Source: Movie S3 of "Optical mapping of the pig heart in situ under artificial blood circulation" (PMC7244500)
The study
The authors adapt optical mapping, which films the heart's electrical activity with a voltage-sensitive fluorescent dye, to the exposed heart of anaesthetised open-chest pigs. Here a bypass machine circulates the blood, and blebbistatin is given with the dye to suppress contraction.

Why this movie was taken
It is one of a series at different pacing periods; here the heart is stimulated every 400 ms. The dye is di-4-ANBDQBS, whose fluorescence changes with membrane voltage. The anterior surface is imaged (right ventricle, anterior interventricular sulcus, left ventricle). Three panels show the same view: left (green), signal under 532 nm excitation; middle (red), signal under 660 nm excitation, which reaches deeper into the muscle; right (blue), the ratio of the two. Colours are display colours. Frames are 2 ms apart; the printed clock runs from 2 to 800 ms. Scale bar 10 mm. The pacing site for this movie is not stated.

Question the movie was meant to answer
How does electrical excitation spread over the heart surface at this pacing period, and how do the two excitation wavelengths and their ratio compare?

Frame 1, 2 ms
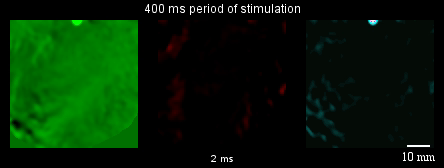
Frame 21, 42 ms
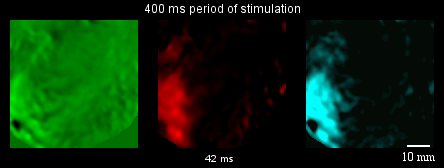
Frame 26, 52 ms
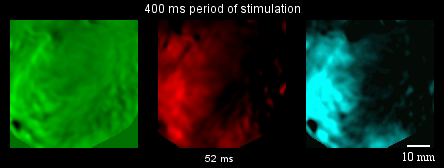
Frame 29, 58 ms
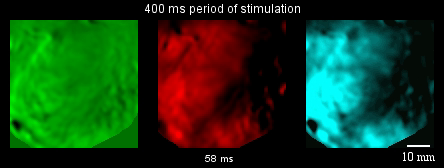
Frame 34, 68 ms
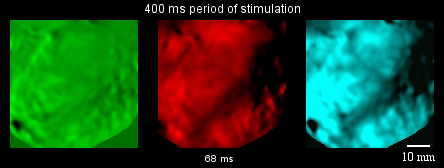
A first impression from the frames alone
Excitation speeds up partway through the beat: slow near the entry edge, then a blurred basal sweep about three times faster. Frames: the wave needs about 26 ms to reach only about 15 mm into the field (about 0.4 to 0.6 m/s). It then fills a basal region over 20 mm wide between about 52 and 68 ms (apparent 1.5 to 2 m/s) as a diffuse brightening rather than a sharp edge. The same happens 400 ms later. The earlier notes record 660 nm rising there before the ratio and 532 nm. Knowledge: cell-to-cell conduction averages about 0.54 m/s in pig right ventricle. Inference: the wave may enter the deep Purkinje network, or a mid-wall wave, only after some spread, and then reach the surface obliquely from below. The two-stage timing suggests late entry into a fast path. Fast along-fibre conduction, depth summation and display thresholds are alternatives.

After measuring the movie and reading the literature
Early activation island vanishes at fast pacing
In what appears to be one pig heart, the electrical wave spreads slowly from its entry point and then sweeps the upper right ventricle about three times faster; in companion movies that area lights up as a separate island at 250 ms pacing and loses its early activation at 200 ms, for a cause that was not tested.

What is untested comes first: nothing here records below the surface, and all five movies appear to show one heart. Depth, Purkinje involvement and the cause of the change with rate are inference.

The first reader saw excitation enter slowly and then sweep the base of the early side much faster. That is right. With each pixel timed at half of its own rise, apparent speed at 660 nm is 0.47 m/s at entry, 0.76 in the middle and 1.63 in the basal region, and all three panels agree. It is not a colour threshold. The supporting argument from a 660 nm lead fails: the lead is the same 3 ms at entry, base and LV, and is absent in the other movies.

Of four other movies, two (500 and 300 ms) show a similar basal/entry speed-up. The other two are the informative ones. At 250 ms, in four of four beats, the basal area appears as a closed island about 29 mm from entry, 13-14 ms ahead of every visible path to it at 660 nm. At 200 ms, in four of four measured beats, the early activation is gone: the island site fires at 133 instead of 63 ms and isochrones climb slowly from below, while the LV moves only from 78 to 90 ms. A wave confined to the visible surface would not make that island.

Three measurements go against a simple deep-route reading. Basal tissue remains about twice as fast as the middle region at all five periods, even at 200 ms, so fixed tissue structure probably explains part of the ratio. At 250 ms the island is earlier in 532 than in 660. At 300-500 ms it is barely isolated, by 0-2.7 ms, so a breakthrough there is extrapolated. A sheep needle study also found epicardium leading in paced LV.

I favour a hidden route surfacing in basal right ventricle, about 70%, with Purkinje tissue as its leading form and a mid-wall muscle wave as the main rival. Its loss at 200 ms may be failure of the route, or refractory basal muscle at its exit.

The source paper plots the two-speed pattern: Fig. 3d gives 0.8 m/s near entry and 2.2-2.4 m/s in the upper RV, with a similar patch for three of four pacing sites. I found no mechanism and no activation map at 250 or 200 ms in the parts read; supplementary figure images were not seen. What is left as new is the island and its loss: one movie each, one heart.

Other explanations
1. Fixed fast basal tissue (fibre alignment). As the whole story about 12%; as a contributor likely. For: basal/middle ratio near 2 at all 5 periods; fast patch fixed for 3 of 4 pacing sites. Against: closed island at 250 ms (4 of 4 beats); at 200 ms basal speed is 0.42 m/s with the direction turned by about 80 degrees, and basal time jumps by 69 ms against 11 ms in the LV.
2. Mid-wall muscle wave without Purkinje tissue, about 25%, a form of hidden route. For: would give breakthrough; 532 is not later than 660. Against: a 13-20 ms lead is large for a thin coupled RV wall (established knowledge). The sheep LV needle study (PMC4215922) found epicardium leading by about 2 ms in paced beats, which counts against any general deep lead, Purkinje included.
3. Display threshold or saturation, under 3%: half-rise timing agrees in 3 panels; 660 plateau saturation 0%.
4. Motion or vessel artefact, about 5%. For: a vessel-like streak at the island brightens first at 250 ms, frame 28. Against: it grows into a full upstroke in 4 of 4 beats and in all panels.
5. Wave merging raising apparent speed: contributes at 300-500 ms, about 5% alone.
6. A change in the heart between recordings causing the 200 ms step, about 12%: one movie at that period, recording order not found.

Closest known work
Nearest: PMC7244500 (source, opened). Same two-speed pattern at 500 ms in Fig. 3d. Left as new: the isolated island at 250 ms and its loss at 200 ms, visible in its movies but not described in the parts read.
PMC12433980 (opened, passages): human model; retrograde Purkinje activation from RV-apex pacing, reconnections shorten myocardial activation, long Purkinje action potentials promote one-way block at short intervals. Same mechanism in principle; simulation, no epicardial island.
PMC4215922 (opened, passages): paced sheep LV, epicardium leads; counts against a general deep lead.
PMC10488835 (opened, passages): pig RV 0.54 m/s, anterior wall 0.44, sinus rhythm; like the entry speed here.
PMC12259691 (opened, passages): Purkinje spikes in the sheep RV outflow tract free wall; an exit there is plausible.
PMC3630331 (opened, passages): canine RV, both surfaces, many cycle lengths; alternans.
PMC5808183, PMC10154624: not opened, search openings only.
Classic canine needle studies: memory only, untested.

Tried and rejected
The 660 nm lead as evidence of depth: tested, rejected. Beat alternation as the cause of the 200 ms change: basal times 148.8-150.0 ms in four beats, so no timing alternation. Activation script with the wrong period for MOESM6 (it is S5, 125 frames per beat): replaced in a check. A check values for 200 ms are invalid (window began while basal tissue was depolarised) and were replaced by cyclic maps in a check. Two 532 border values in a check (-54 ms) are noise. An earlier statement of mine that fixed fast tissue is nearly excluded was too strong: the basal/middle ratio stays near 2 at all periods. Movie S7 was not opened; Fig. 5 (apex pacing) shows no obvious island, which neither supports nor tests the claim.

